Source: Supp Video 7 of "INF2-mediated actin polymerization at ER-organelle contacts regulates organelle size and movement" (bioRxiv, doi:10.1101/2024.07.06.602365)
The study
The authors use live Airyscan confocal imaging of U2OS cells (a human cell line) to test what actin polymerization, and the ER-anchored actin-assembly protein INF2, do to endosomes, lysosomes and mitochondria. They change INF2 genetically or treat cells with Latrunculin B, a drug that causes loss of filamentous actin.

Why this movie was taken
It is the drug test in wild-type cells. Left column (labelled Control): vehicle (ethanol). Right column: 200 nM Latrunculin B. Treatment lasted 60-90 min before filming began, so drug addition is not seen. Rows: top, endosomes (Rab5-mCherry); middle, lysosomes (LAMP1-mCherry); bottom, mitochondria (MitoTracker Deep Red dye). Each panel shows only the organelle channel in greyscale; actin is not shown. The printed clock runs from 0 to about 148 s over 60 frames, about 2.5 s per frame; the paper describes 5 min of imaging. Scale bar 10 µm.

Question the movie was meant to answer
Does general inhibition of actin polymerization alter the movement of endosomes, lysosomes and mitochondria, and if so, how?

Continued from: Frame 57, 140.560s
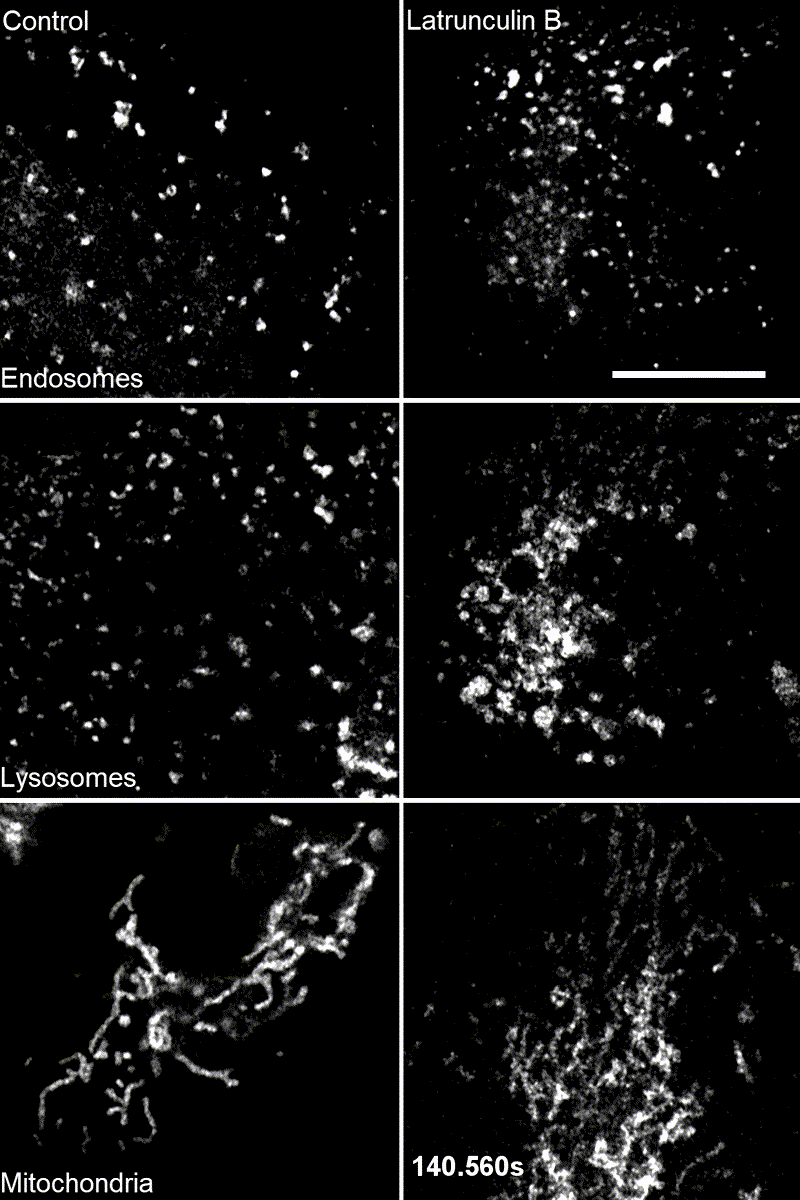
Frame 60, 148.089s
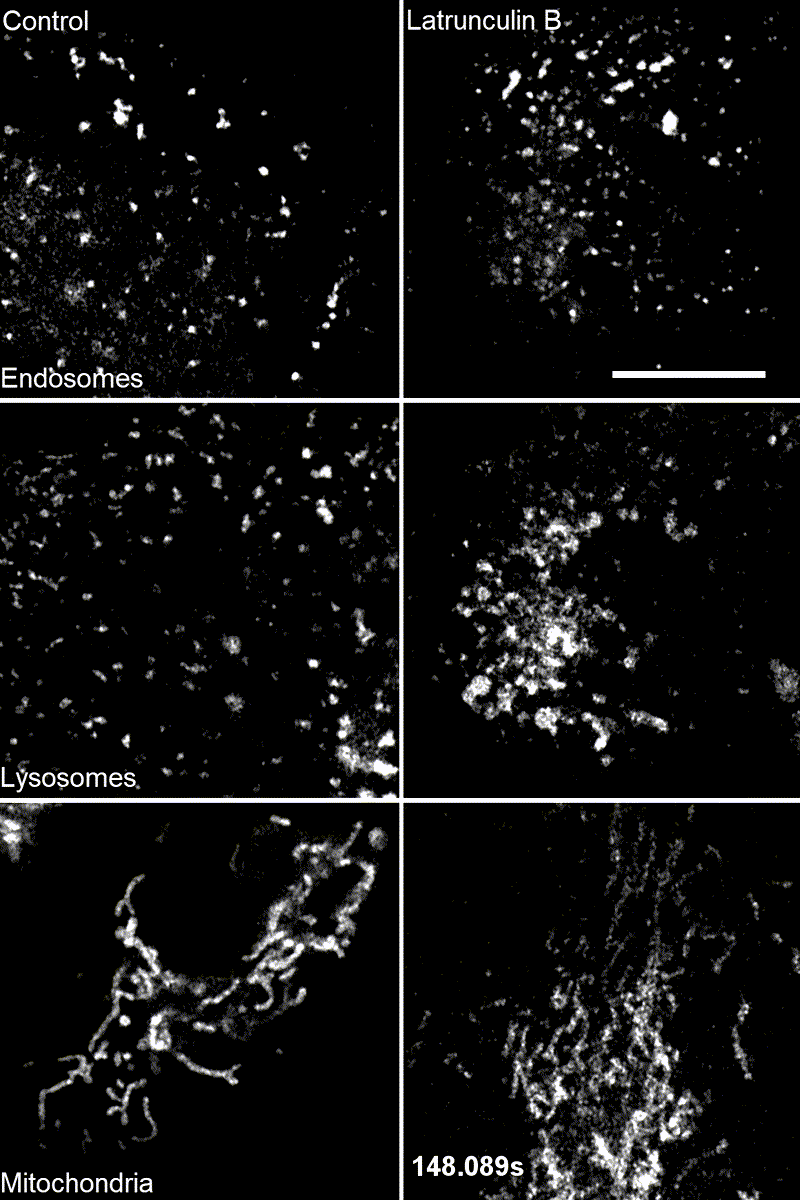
Lysosomes without actin assembly re-form contacts as readily as they break them. At the lower margin of the treated mass, the brighter of the two separated LAMP1 bodies moves inward and joins a neighbour as an elongated cluster, while the ring-like one stays outside, which favours transient contact over fission. The open space near the outer side partly fills, but the two largest bodies still hold position within the mass.

Control endosomes can also run fast: one peripheral Rab5 endosome appears to come up against a neighbour, then retreats about 2 µm in about 2.5 s, a speed typical of microtubule motors. Nearby puncta straighten into a row, probably along a microtubule. In the treated cell, bright endosomes elongate and shift within the upper group.

Control mitochondria largely keep their layout, though the free tip of one long mitochondrion opens into a short fork. In the treated cell the hooked strand persists, and beside the network a rod-shaped mitochondrion meets a smaller rounded one end to end within about 5 s, by contact or fusion. So mitochondria still move and meet without actin assembly. Whether actin changes how often or how freely organelles move needs tracking in many cells.

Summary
U2OS cells probably move organelles mainly with microtubule motors, while actin can tether, obstruct or push them. The drug had acted for 60-90 min before filming, so the movie shows an established state.

In the treated cell, a peripheral Rab5 endosome ran about 2 µm in 5 s early on, bright ones exchanged neighbours, and a short row merged into one large body at 85-90 s that stayed whole and moved as a unit. Most large control endosomes stayed local and one chain compacted by 80 s, but one large body ran about 3 µm in 10 s at 80-90 s, and a peripheral one ran fast near the end.

Treated lysosomes stayed crowded. Their upper chain formed a band around 60-80 s and dispersed by 120 s, and contacts at the lower margin broke and re-formed by 148 s. The whole mass, including its two largest bodies, crept about a micrometre in one direction. Small control lysosomes shifted and their dense group reorganized.

Control mitochondria kept their layout, with local bending and brief contacts, while treated outer strands bent and realigned throughout and two peripheral mitochondria met end to end near 148 s.

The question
The movie answers this partly: transport clearly persists after the drug, and any increase in movement is modest here. Mitochondria give the clearest difference: over 20 s, patches of the treated network shift by a median of about 0.15 µm against 0.09 µm in the control, and about 20% against 5% move more than 0.3 µm. The treated network is finer and dimmer, however, and another control cell from the same study moved as much as the treated one over a similar time. For endosomes, the largest treated bodies shift slightly more over 20 s (median about 0.3 against 0.2 µm), while smaller bright ones move alike. Lysosomes differ mainly in distribution, already present at 0 s; crowding makes treated ones hard to track and control ones move too. A weak restraint by actin fits, but one cell per panel and different cell regions prevent a statement about size or reproducibility of the effect.

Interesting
1. Treated lysosomes curve around a clear space, probably the nucleus, and over 148 s the whole mass shifts about a micrometre without gathering much tighter; a distant patch does not follow that direction. The treated Rab5 cell creeps a similar distance. Cell retraction or drift could explain both better than dynein-driven gathering. I am fairly sure of the collective shift, unsure of the cause. Label membrane, nucleus and centrosome.

2. A treated Rab5 body about 1 µm² in area forms by merging at 85-90 s and lasts to the end. In HeLa cells, Latrunculin B makes early endosomes move fast in random directions, fuse and enlarge (PMC3098849), so fusion is plausible, but clustering is equally possible. Bodies this large exist in both cells from the start, so no net enlargement is shown. Confidence is low. Image volumes with cargo and a second endosomal marker across many cells.

3. Two small control mitochondria touch, part and swing alongside each other, then meet a neighbouring tip at about 115 s and lose it by 120 s. This suggests frequent contact without lasting fusion. I am moderately confident. Fast volume imaging and a photoactivatable matrix marker would test it, with and without Latrunculin.

